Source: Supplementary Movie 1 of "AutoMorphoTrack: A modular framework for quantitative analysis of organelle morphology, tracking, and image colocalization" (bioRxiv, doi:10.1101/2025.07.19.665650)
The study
The authors build and test open-source Python software that segments organelles in fluorescence movies, measures their shape, tracks their centroids and measures the overlap between two channels.

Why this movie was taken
It is the example recording ("Sample8") for the software, one of ten cropped regions from a single live confocal recording (40× oil objective, 37°C, 5% CO₂) of human iPSC-derived midbrain dopaminergic neurons matured for 2 weeks. No treatment is described. Single panel, false colour: mitochondria (MitoTracker Orange) are shown in blue and lysosomes (LysoTracker Green) in orange. The two channels are added together, each with fixed display limits for all frames; this is not a map of overlap. 40 frames, 258 × 258 pixels, labelled Frame 0 to 39. The frame interval is uncertain (5 s reported, 7.497 s in the file metadata); playback speed is arbitrary. There is no scale bar and no pixel size is given.

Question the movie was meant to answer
What are the number, shape, movement and relative position of the mitochondria and lysosomes in this region over the recording?

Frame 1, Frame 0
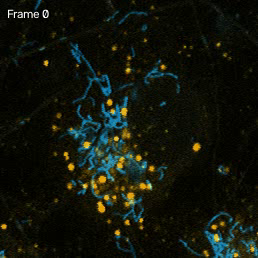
The organelles here belong to living human midbrain dopaminergic neurons, which depend on mitochondria for ATP and calcium buffering and on lysosomes to degrade worn-out material. MitoTracker Orange is drawn into mitochondria by their membrane potential, and LysoTracker Green collects in acidic compartments, so late endosomes may be labelled too. In neurons generally, kinesin and dynein haul both organelles along microtubules, mitochondria fuse and divide, and the two can touch at membrane contacts or meet when lysosomes clear damaged mitochondria. The recording asks how they are shaped, how they move and how close they stay without treatment.

At the start, one cell's mitochondria form a crowded, partly connected tangle beside a rounded, organelle-poor area that is probably the nucleus, with long curved or branched tubules reaching outward. This elongated form argues against wholesale fragmentation. Lysosomes are compact and round, varied in size, and concentrated among and below the tangle, with others scattered farther out. Part of a second cell, with a similar mix, lies at the lower right corner. Short mitochondria lie in line along a faint process at upper left, probably a neurite. One tubule bends around several lysosomes, and a few signals coincide, but at this resolution that shows proximity, not contact or mitophagy. The diffuse MitoTracker patch beside the tangle may be out-of-focus mitochondria.

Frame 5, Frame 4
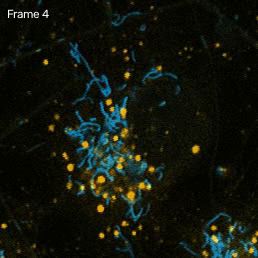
Motors are probably redistributing a few organelles while most of the cell's mitochondria and lysosomes jiggle in place. Below the tangle, a small lysosome swings around a larger neighbour, then appears to break away between Frames 1 and 2, travel outward and slow. That run-and-pause pattern fits intermittent microtubule transport, although identity across the jump is inferred. The large isolated lysosome beside the nucleus only wanders back and forth, as if tethered or confined. A faint, thin mitochondrion also seems to leave the edge of the tangle opposite the nucleus and slide outward.

Other mitochondria mainly change shape. Near the top, two neighbouring tubules meet, close into a loop by Frame 2 and then form a hooked strand, consistent with fusion or simple overlap. Farther below the tangle, a curled mitochondrion opens at Frames 3–4, perhaps by uncoiling or tilting out of focus. The network remains elongated overall.

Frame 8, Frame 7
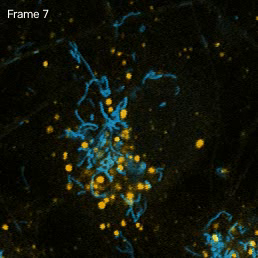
Mitochondrion-lysosome pairings loosen here without clearly ending. The lysosome on the arched tubule above the nucleus stays through Frame 6, and its signal drops out at Frame 7, too abruptly to tell removal from loss of focus. Another, overlapping a mitochondrion at the tangle's lower left edge, shifts a little toward the looped tubule at Frame 5 while its partner stays; a thin tubule then comes into view running up to it.

Lysosomes still move in steps, probably as motors engage and release. One below the tangle jumps back toward it between Frames 5 and 6, then slows, and a smaller one apparently hops beside a neighbour by Frame 7. The large isolated lysosome shifts once, by Frame 5, and then nearly holds, still compatible with confinement.

The faint mitochondrion left of the tangle keeps gliding outward, turning as if following a curved track. The top strand's hook narrows, and at Frame 7 its free arm swings over to trail toward the cell body, dim but still joined. Its parts therefore move independently, which leaves open whether they ever fused.

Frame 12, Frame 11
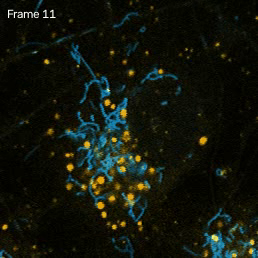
One arm of the top mitochondrial strand now separates and travels. The arm that trailed toward the cell body at Frame 7 lies clear of the strand at Frame 8, and a faint piece that is probably the same mitochondrion moves inward by steps, passing close to a short neighbour at Frames 10–11. The earlier hook was therefore an overlap, or a fusion soon followed by division.

Lysosomes are reversing as well as pausing, which suggests that opposing kinesin and dynein motors take turns on the same cargo. Below the tangle, one lysosome climbs back toward the cell body by Frame 9, then nearly stops. Its neighbour first edges outward, then turns back after Frame 9 and speeds up. Beside them, two small lysosomes give way to one spot by Frame 8, which looks larger from Frame 10. They could have fused or simply overlapped, or one may have left focus.

The arched mitochondrion's lysosome signal is back at Frame 8 and stays, so it had probably only left focus.

Mitochondria along the upper-left process advance and stretch into line, consistent with neurite transport. The faint mitochondrion left of the tangle turns back toward it, so its outward run was not sustained. The angular loop at the tangle's lower edge widens without fragmenting, whereas the curl farther below re-coils at Frame 9, so its opening was reversible. The isolated lysosome creeps slightly outward, still loosely confined.

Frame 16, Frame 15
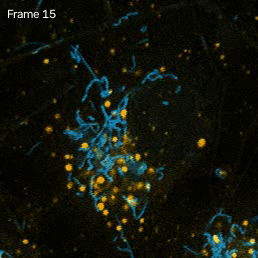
Mitochondrial tubules are lengthening and shortening here, probably as motors or growing microtubules pull on flexible membranes. Below the cell, the curled mitochondrion unbends again at Frame 14 and by Frame 15 reaches a thin strand toward the tangle. At the tangle's lower left edge, the hooked tubule shoots out a thin tip at Frame 12 that is mostly gone by Frame 13. The open loop's outer arm seems to meet a neighbouring mitochondrion at Frame 13, but a gap shows by Frame 15: brief fusion or mere overlap. Above the nucleus, the mitochondrion that probably came off the top strand moves farther toward the cell body, bends into a comma and starts to straighten at Frame 15.

Beneath the tangle, one larger lysosome gives way to two at Frame 12; if this is the merged spot I described earlier, overlap is now likelier than fusion. Left of the tangle, paired lysosomes pivot and swing back without parting, perhaps physically linked. At lower left, a lysosome creeps, then runs at Frame 15.

The arched mitochondrion keeps its lysosome. Mitochondria along the upper-left process remain visible in line, although the streak that reaches farthest along it at Frame 12 shortens or slips back by Frame 14.

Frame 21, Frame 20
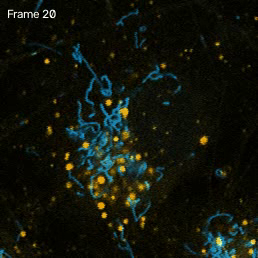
Individual mitochondria are travelling and bending while the cell's overall layout holds. The clearest run is above the nucleus: the comma-shaped mitochondrion reverses, straightens by Frame 17 and glides away from the cell body, reaching a short neighbour by Frame 20. Leading with one end while stretched suggests motors pulling along a microtubule, and the reversal suggests that the dominant motor changed.

At the tangle's lower left edge, the tubule's outward tail retracts and curls inward beneath nearby lysosomes by Frame 18, leaving the large lysosome at its former tip behind. So that closeness did not hold them together. Next to it, a lysosome at the end of a short mitochondrion apparently edges off from Frame 18 and reaches the hooked tubule at Frame 20, dimmer, so its identity is tentative.

The paired lysosomes rock back and forth again without parting, strengthening the case for a link. The lower-left lysosome's run ends around Frame 17, another brief burst. At the tangle's upper left, one tubule lengthens until its tip nears the hanging end of a zigzag mitochondrion at Frame 18, but that end has swung away by Frame 19, an approach without lasting fusion.

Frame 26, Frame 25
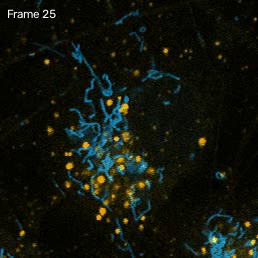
Transport is now visibly separating one mitochondrion-lysosome pairing. The arched mitochondrion's lysosome dims, brightens again by Frame 23, then runs outward through Frame 25, covering more ground at each step. Because it can be followed away, this is better evidence of separation than its one-frame disappearance at Frame 7. It probably recruited active motors or was released from a tether.

The travelling mitochondrion above the nucleus meets its short neighbour at Frame 21, and they form one bent strand that persists and shifts through Frame 25. This is consistent with fusion, although shared membrane is not shown.

At the tangle's lower left edge, the lysosome near the hooked tubule apparently returns to the short mitochondrion's end by Frame 24, suggesting brief visits to both. The hooked tubule then extends a thin tail outward, probably pulled by motors or a growing microtubule. Beyond it, two large lysosomes converge until they abut, without visible fusion. The small paired lysosomes keep pivoting together.

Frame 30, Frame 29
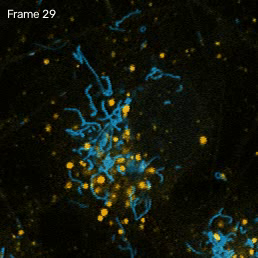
Motors appear to haul the linked lysosome pair as one cargo. The two edge inward at Frames 26–27, jump together to the tangle's edge by Frame 28, and turn along it by Frame 29. Staying side by side through this run is the best evidence so far for a physical link.

Above the nucleus, the bent mitochondrial strand comes apart at Frame 26. Its upper piece continues outward and by Frame 28 lies against the lower end of the top strand, probably the one it left at Frame 8, while a short remnant stays behind. This weakens my fusion reading at Frame 25: the partners may only have overlapped, or fused briefly and divided.

Left of the nucleus, the zigzag mitochondrion comes away from the long straight tubule at Frame 28 and straightens at Frame 29, suggesting released tension, whether by fission or loss of overlap. Its lower end meanwhile becomes continuous with a short mitochondrion below, a possible fusion. A faint mitochondrion farther below swings round and probably heads inward, as if following a curved track. On the nuclear side, a thin tubule projects from the diffuse patch, swinging as it lengthens.

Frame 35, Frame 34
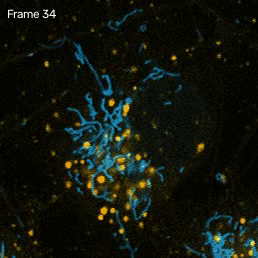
The lysosome pair I called one linked cargo parts at Frame 30. One spot moves back outward while the other stays at the tangle's edge, reaching about three times their earlier spacing by Frames 31–32, before they draw together again at Frames 33–34. If these are the same two organelles, their link was temporary, or they had merely shared a track. In other cells, tethered lysosomes mostly untether rather than fuse [PMC9437119].

Just below, a mitochondrial tubule still looks continuous at Frame 33 but lies in separate pieces at Frame 34, as a lysosome from its end shifts inward to the loop. Lysosome contacts mark some fission sites in other cells, but here bending out of focus could also explain the gaps.

Elsewhere, motors probably keep working in bursts. The lower-left lysosome jumps at Frame 30 and then creeps, while one above the nucleus accelerates after Frame 32. The large isolated lysosome steps at Frames 30 and 34 but stays within the small area it has wandered over before, so it still looks confined. The mitochondrial piece beside the top strand bends into a hook and loses contact with the strand from Frames 30–31, favouring overlap over lasting fusion. The thin projection on the nuclear side shortens.

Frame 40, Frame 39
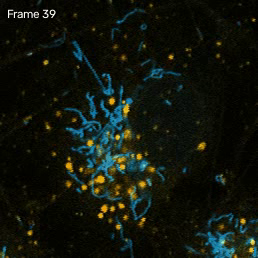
The broken-looking mitochondrion at the tangle's lower left edge becomes one tubule again: its pieces line up by Frame 36 and form a nearly straight strand by Frame 37. This weakens my Frame 34 fission reading, since the tubule may only have bent out of focus, although division and re-fusion remains possible. A lysosome returns from the loop to the tubule's inner end by Frame 36 and stays, so their association recurs.

The probable lysosome pair is close together again at Frame 35 and moves outward to a large lysosome by Frames 36–37. The two part for a second time at Frames 38–39: one stays against the large lysosome while the other shifts inward. Any link therefore forms and breaks, rather than holding.

From the upper part of the tangle, a thin mitochondrial tubule shoots outward along the nuclear side at Frames 35–36 and then partly shortens, probably pulled by motors or a growing microtubule. Above the nucleus, a lysosome runs outward, then slows after Frame 36. The hooked piece beside the top strand, already separated from it, straightens and swings away at Frame 36, then bends again. The loop below the tangle now looks nearly closed.

The recording ends with many local rearrangements but an elongated network and a stable overall layout; neither lasting fusion nor mitophagy is demonstrated.

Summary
These dopaminergic neurons keep a stable organelle layout while motors, probably kinesin and dynein on microtubules, move individual mitochondria and lysosomes in bursts. One cell holds a dense, elongated mitochondrial network beside its presumed nucleus, with lysosomes crowded within and below it (Frames 0–39). Lysosomes below it run, pause and reverse (Frames 1–11), and one above the nucleus leaves its arched mitochondrion from Frames 23–25. A probable lysosome pair moves inward together by Frame 28, parts at Frame 30, meets again at Frame 35, moves back outward and has parted by Frame 39, so any link was temporary.

Mitochondria bend, extend and slide. One arm of the top strand separates at Frame 8 and probably travels toward the cell body, turns, meets a neighbour at Frames 20–21, separates at Frame 26 and returns beside the strand by Frame 28. These meetings could be brief fusion and division or mere overlap. A tubule that looked broken at Frame 34 is continuous by Frame 37, so apparent fission can mislead. Whole-network fragmentation does not occur, and mitophagy is not demonstrated.

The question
The movie answers partly. Shape and position are clearest: mitochondria are mostly long tubules plus short pieces and small rings, lysosomes are round and varied in size, and both concentrate beside the nucleus (Frames 0, 20, 39). Movement is clear for isolated organelles (Frames 20–25, 28) but ambiguous where organelles cross or leave focus. Relative position changes: some pairings dissolve, others persist or recur, yet closeness does not prove contact. Number is not answered reliably. LysoTracker spots number roughly 120–140 per frame at one contrast cutoff but about three times more at a looser one, without a clear trend at either, and the mitochondrial tangle cannot be divided by eye into individuals. Speeds and sizes cannot be given, because the frame interval is uncertain and scale is missing.

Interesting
1. Some mitochondria look ring-shaped. One at the top is compact at Frame 0, shows a hollow centre around Frame 10 and is an open ring from Frames 20–21 to 39. In other cells, rings appear within minutes of depolarisation, and most are indented spheres without a true hole [PMC5762872]. Light damage is therefore possible, although MitoTracker over the network does not fall during the recording and a curled or rotating mitochondrion could look similar. Ring appearance: fairly sure; stress: speculative. Test with z-stacks, electron microscopy, lower light and antioxidants.

2. Mitochondrion-lysosome pairings differ in durability. A small mitochondrion beyond the nucleus, clearly ring-shaped from about Frame 14, keeps a LysoTracker signal beside it in Frames 0–39 while the two drift together, whereas the arched tubule loses its lysosome after Frame 23. In similar human dopaminergic neurons, contacts in the cell body lasted about 80 s on average [PMC7985376]; with either possible frame interval, the arched pairing lasted about 2–3 min and the other at least 3–5 min. Tethering could explain this, as could chance. Persistence: fairly sure; tethering: low confidence. Test with a contact sensor, Rab7 or TBC1D15 mutants, and comparison with randomised positions.

3. The zigzag mitochondrion joins the long straight tubule at Frame 20, comes away at Frame 28 and lies farther away at Frame 39. Around the same time (Frame 29) its lower end becomes continuous with a short mitochondrion. The lasting gap is the best fission candidate, with moderate confidence, and the new join is a possible fusion, with lower confidence, because overlap could mimic either. Test with photoactivated matrix GFP and labelled Drp1.

